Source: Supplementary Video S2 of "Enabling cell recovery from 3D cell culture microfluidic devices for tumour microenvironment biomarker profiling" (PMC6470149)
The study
The authors grow human tumour cell lines (HCT-116 colon carcinoma and U-251 MG glioblastoma) embedded in type I collagen hydrogels, and test an enzymatic method, using collagenase P, for taking the cells back out for later analysis.

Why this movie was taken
It is part of the tests of how the enzyme treatment affects the cells, filmed without washing steps that might remove dead cells. A small droplet of collagen gel containing cells, outside the microfluidic device, is treated with 8 mg/ml collagenase. All cells are labelled with the cell tracker CMFDA (green); propidium iodide (red) enters cells with a damaged membrane and marks them as dead. It is a single-panel fluorescence time-lapse. Which of the two lines is shown is not stated, nor is the exact moment of enzyme addition relative to the first frame. The printed clock (min:s) runs from 00:00 to 17:10, about 5 s per frame. Scale bar 200 µm.

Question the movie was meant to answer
What happens to the embedded cells and to their membrane integrity during exposure to collagenase?

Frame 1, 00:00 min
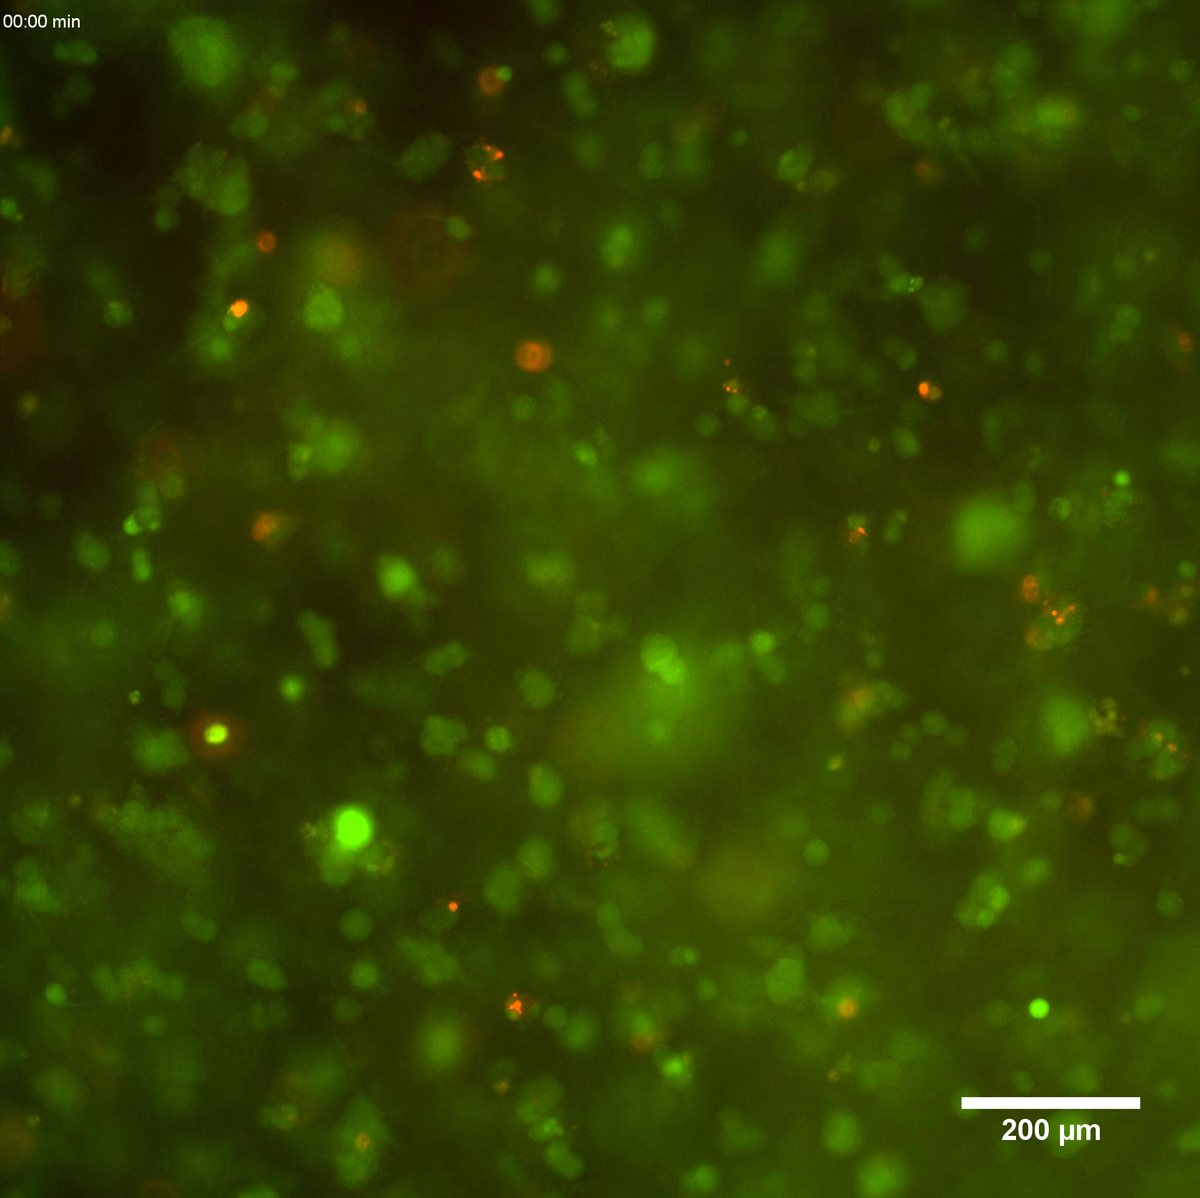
Human tumour cells sit here in a mesh of type I collagen, which normally holds them at fixed depths and gives their integrins fibrils to grip. Collagenase P, a bacterial enzyme preparation, cuts the collagen triple helix; as the fibrils fail, the cells should lose their support and become free to move or sink. The collagen is unlabelled, so its digestion can only be read from how the cells behave. The experiment asks whether releasing them also damages their membranes. Living cells trap CMFDA after esterases and glutathione convert it into a fluorescent product that cannot easily leave. An intact membrane excludes propidium iodide, which lights up on binding nucleic acid once the membrane is breached.

At the start, the gel appears to hold the cells throughout its depth, singly and in small clusters, many above or below focus. Most carry CMFDA without evident propidium, so their membranes are probably intact. A minority are already propidium-positive, some with several compact specks that suggest fragmented nuclei, probably from apoptosis. These deaths set the baseline, though the enzyme may already be present. One rounded cell holds exceptionally strong CMFDA, perhaps from greater dye uptake or compaction; its brightness alone does not prove better health. A single frame cannot show whether the matrix has begun to yield.

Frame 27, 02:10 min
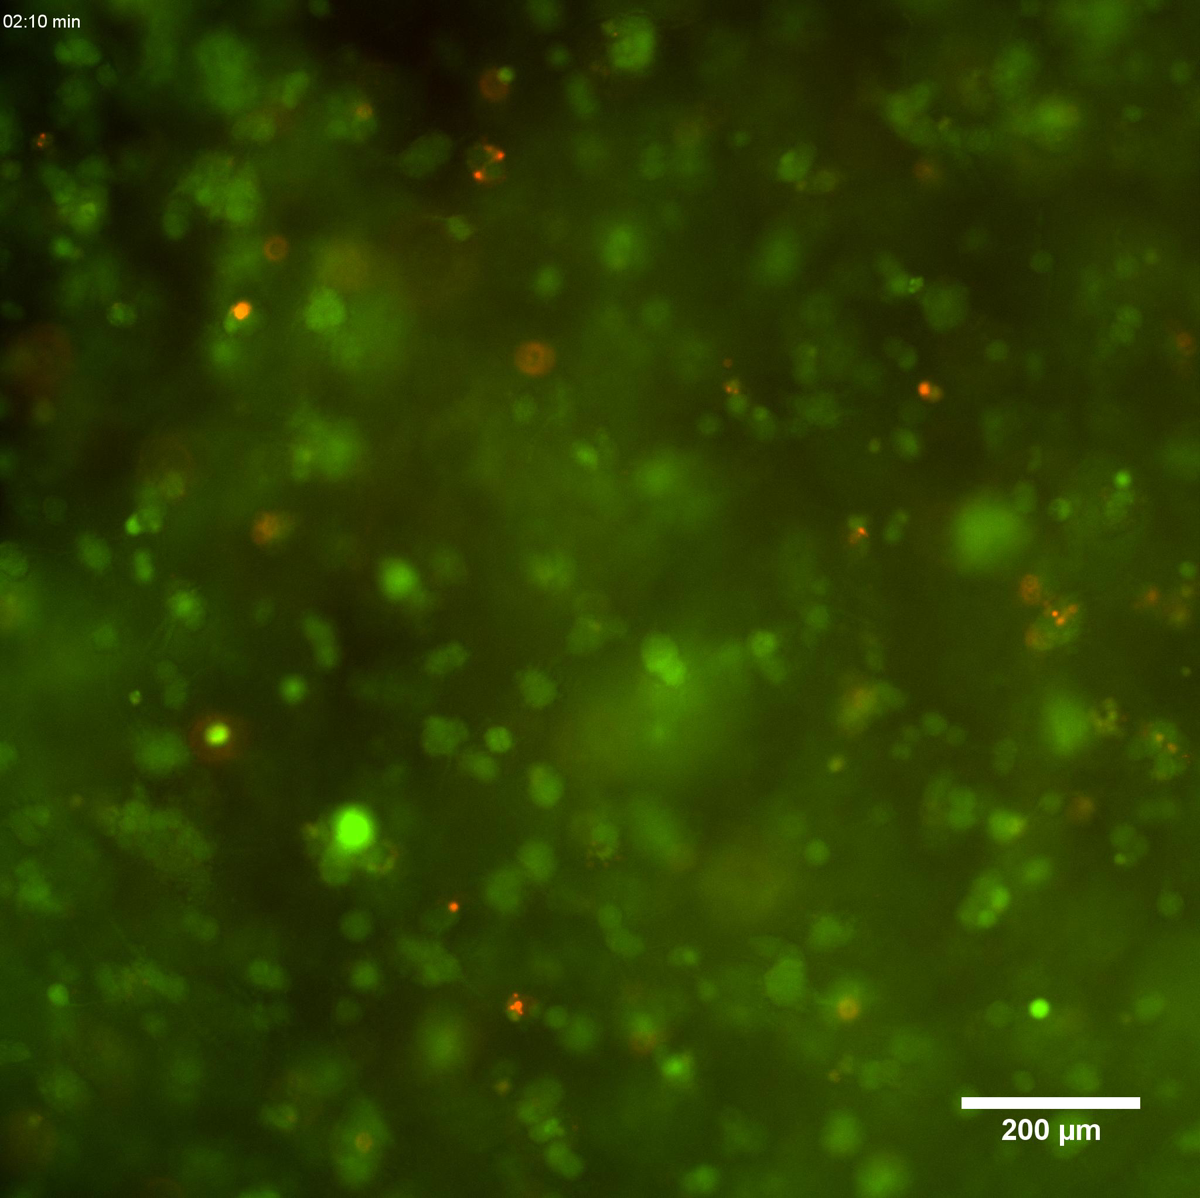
The collagen seems to be giving way unevenly: at the upper-left margin of the field cells are already moving, while almost everywhere else they are still held. A propidium-positive dead cell that began at that edge moved inward by roughly 40 µm, mostly within the first minute. A loose group of CMFDA-labelled cells then came into view beside it and partly sharpened, so these cells probably shifted in depth as well as sideways. Cells of this type do not crawl this fast, and a dead cell cannot crawl at all, so the movement is passive. Local fibril cutting is the likely cause, perhaps where enzyme reaches the gel first, although fluid flow or gel relaxation could contribute.

Most other cells, including the strongly CMFDA-labelled one, keep their positions and neighbours. No settled cell clearly gains propidium; the extra dead cell arrived already stained. Two minutes therefore show early loosening without evident new membrane damage.

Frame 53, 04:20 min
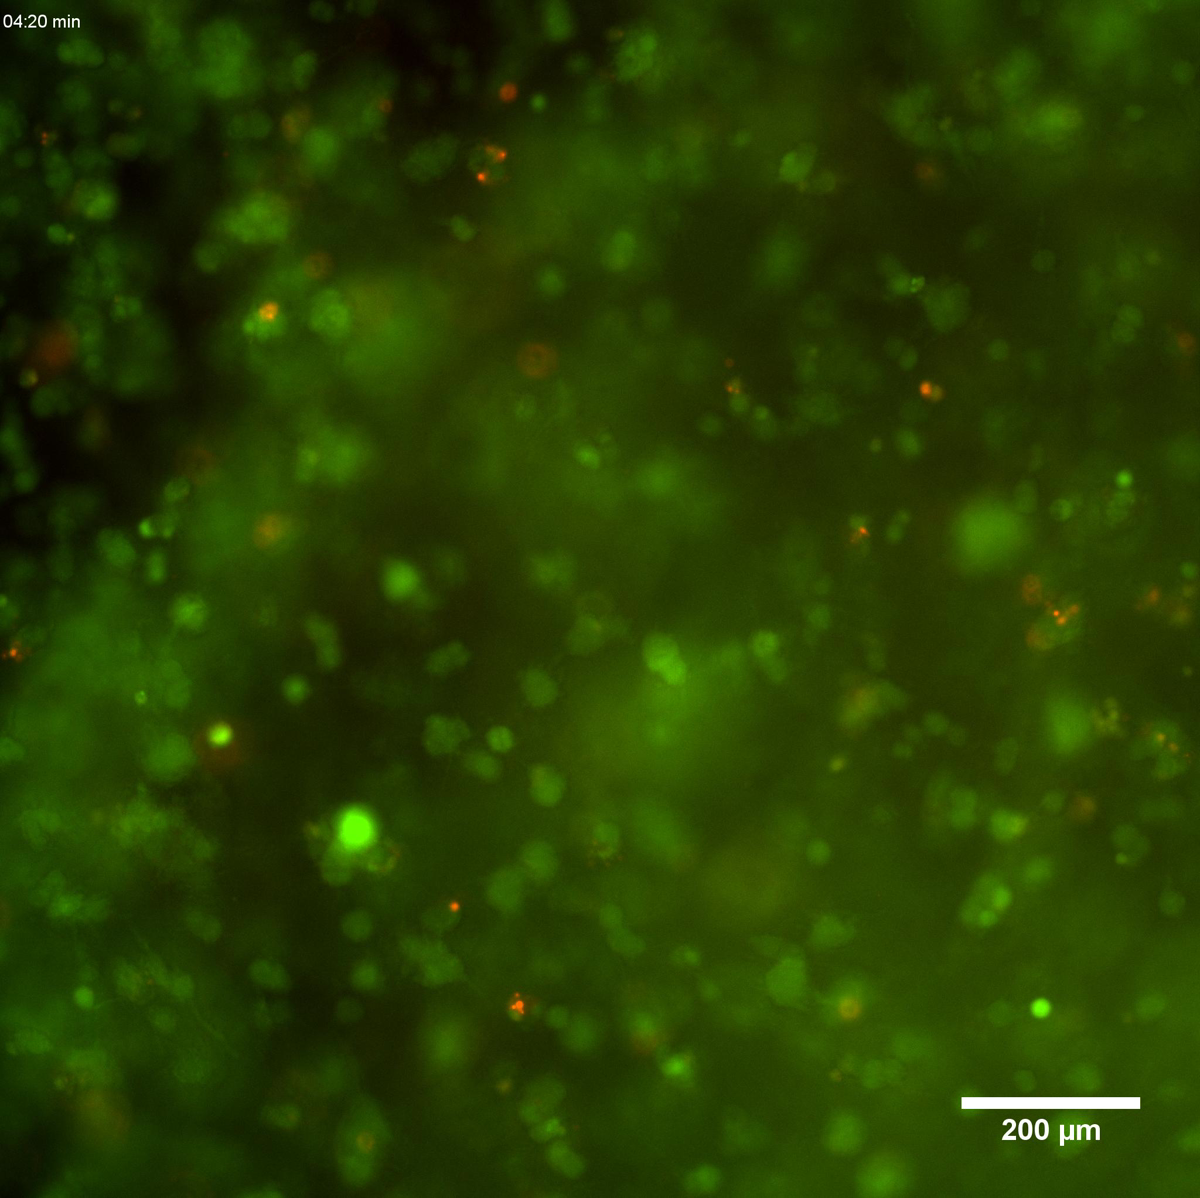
The loosened zone is spreading inward from the left edge, and the gel appears to be yielding as a front rather than everywhere at once. Displacement falls steeply with distance: the CMFDA-labelled cluster near the upper-left edge travels about 50 µm, a propidium-positive cell just ahead of it about 25 µm, and the strongly CMFDA-labelled cell only a few micrometres. That dead cell barely moves at first, then speeds up after about 03:35. Many moving cells keep their neighbours, so surviving fibrils probably still link them. Cutting at the border may let a tensioned network recoil inward, or flow may push softened gel. The out-of-focus haze behind the front thins, suggesting that fewer cells remain suspended above and below there.

Cells in the interior and on the right stay anchored, and none clearly gains propidium. A dead cell entering at the left edge arrives already stained; the fading signal in the moving dead cell probably reflects a depth change, not membrane repair.

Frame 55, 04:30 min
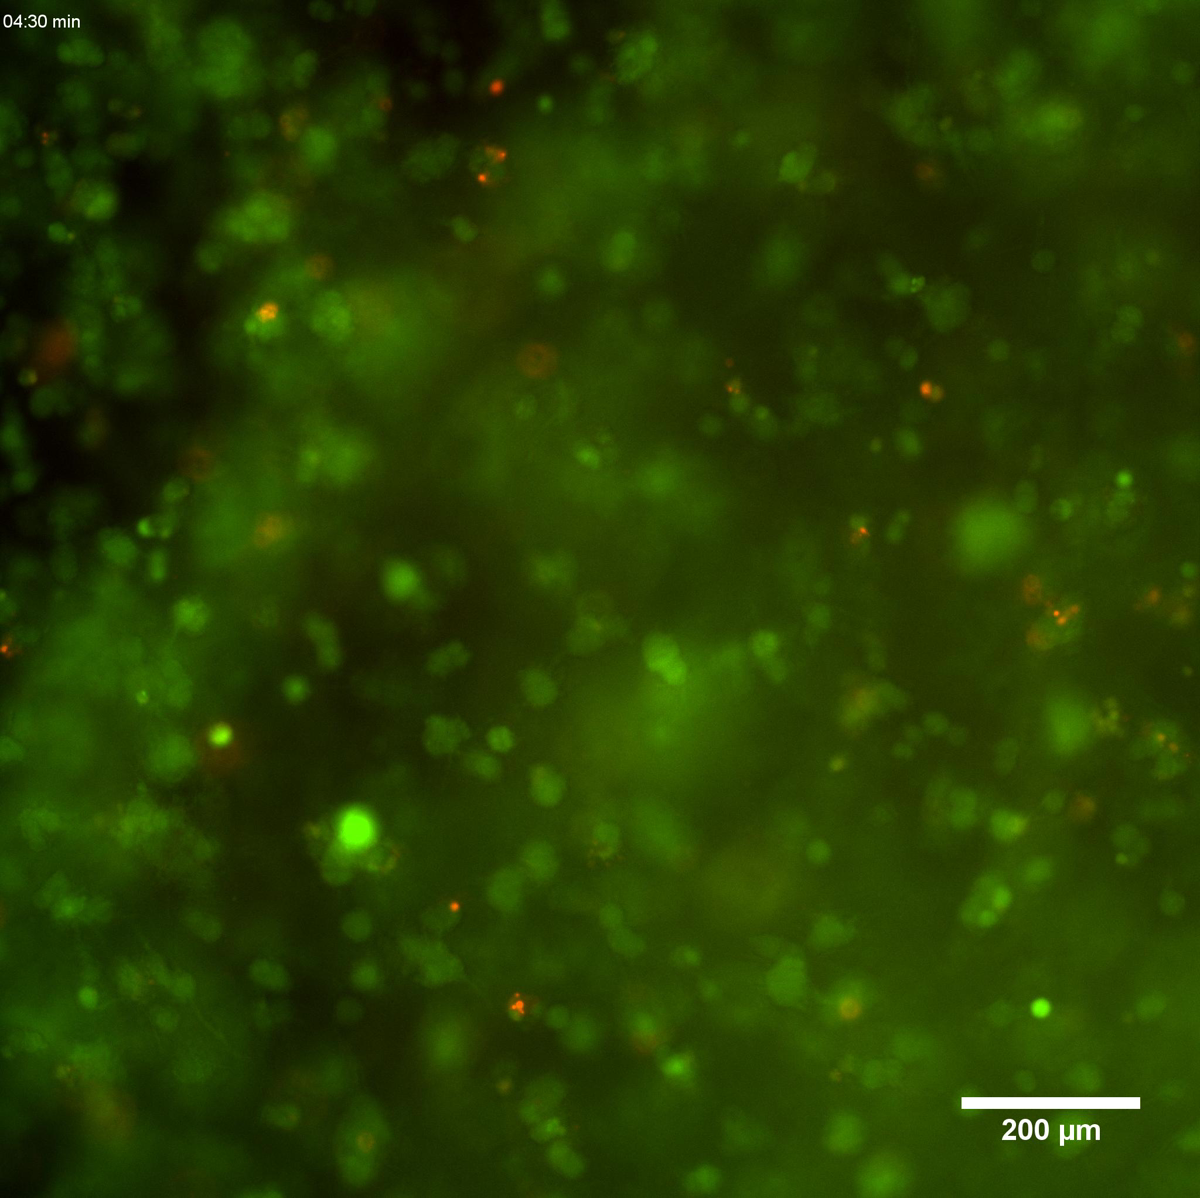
Some cells near the yielding border now move separately, which suggests that individual cells there are losing their mechanical link to their neighbours. Near the upper edge, a propidium-positive dead cell drifts about 15 µm toward the left while a small CMFDA-labelled cell beside it moves several micrometres the other way. The fragmented dead cell just below them stays put. A network recoiling as one sheet would not easily pull close neighbours apart, so these two have probably come loose in partly digested gel, or lie at different depths and are carried by small fluid currents.

At the left edge, the dead cell that recently entered reverses and moves outward by roughly 10 µm. This weakens the earlier idea that simple inward recoil drives all the motion, and makes local flow more likely to contribute.

Most of the interior stays anchored, including the strongly CMFDA-labelled cell and its companions. No cell visibly gains propidium, though ten seconds is too short to exclude slower injury.

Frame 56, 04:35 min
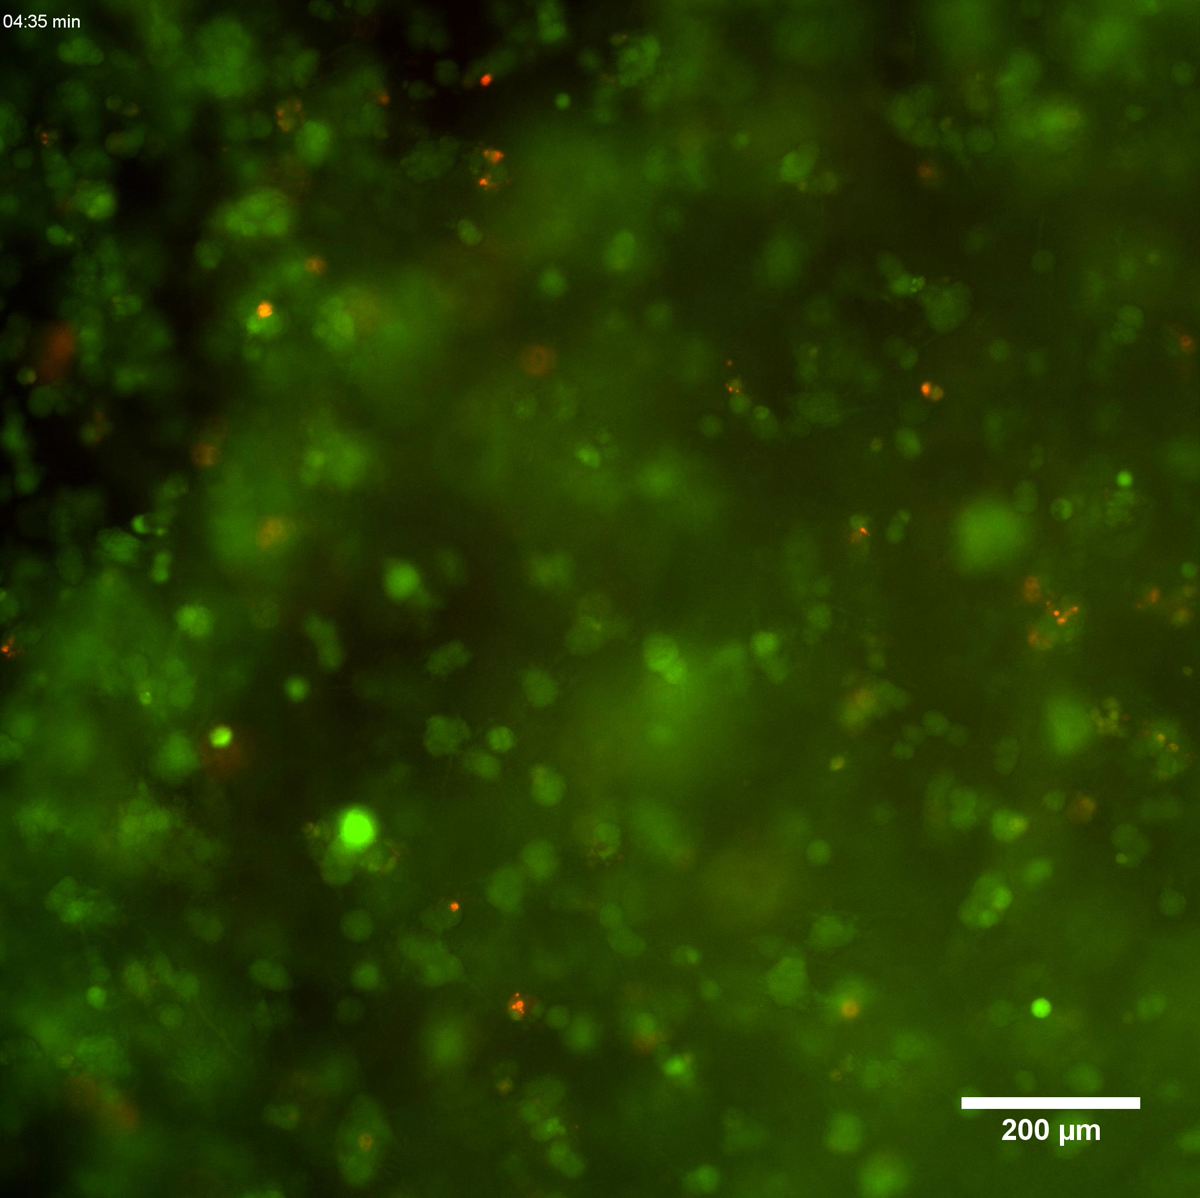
Cells along the yielding border keep coming loose, but filming probably paused here and was refocused. CMFDA and propidium signals drop by about 6% over the whole field at once, anchored cells sharpen too, and loosened regions shift several times farther than in the steps just before. More than five seconds may therefore have passed, so this step cannot give a speed.

Near the upper edge, the propidium-positive dead cell and the small CMFDA-labelled cell beside it continue to separate, by roughly 15 and 20 µm in opposite directions. Both were already moving these ways, so their motion is still best read as passive, with small currents carrying freed cells through digested gel. The fragmented dead cell below them shifts only a few micrometres, so it is probably still held or lies in slower fluid. Farther down the border, another dead cell moves about 12 µm and becomes sharper.

Several dead cells here look brighter, but they were already propidium-positive and are mainly more compact in focus, so this is not evidence of new membrane failure. The strongly CMFDA-labelled cell and its companions stay together, suggesting that the interior matrix still holds.

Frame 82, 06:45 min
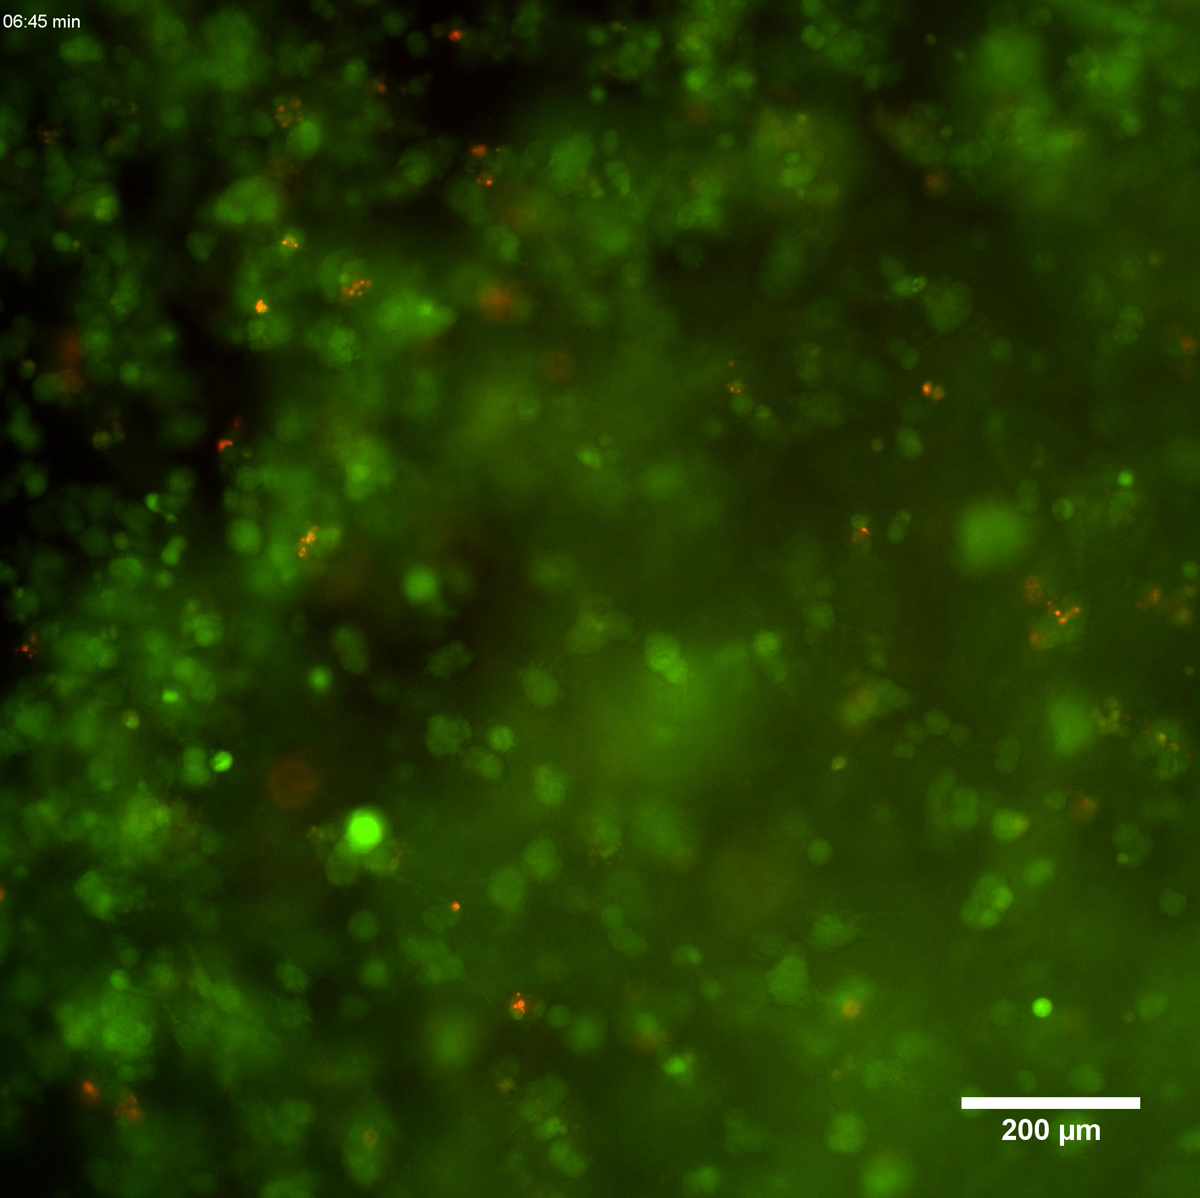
The gel along the left side is losing its ability to hold cells at separate depths, and the cells there appear to be settling as it softens. Blurred CMFDA-labelled cells gradually sharpen into a crowded band and the haze above or below them thins, while cells in the middle and lower right keep their positions and focus. A focal shift alone would not affect only one side. The change takes about two minutes, whereas free cells in watery medium usually sink faster, so residual collagen probably still slows them.

Yielding has also begun along the upper edge: cells near the upper-right corner shift about 20 to 30 µm inward from about 05:00. Elsewhere sideways transport continues. One diffuse dead cell near the strongly CMFDA-labelled cell moves about 80 µm inward and blurs further, so it is leaving the focal plane. The strongly labelled cell moves about 10 µm with its companions, suggesting that strain now reaches their still-connected matrix.

Several propidium-positive cells resolve into bright specks, but most trace back to already stained blurs. They reveal earlier deaths; no clearly followed CMFDA-labelled cell gains propidium.

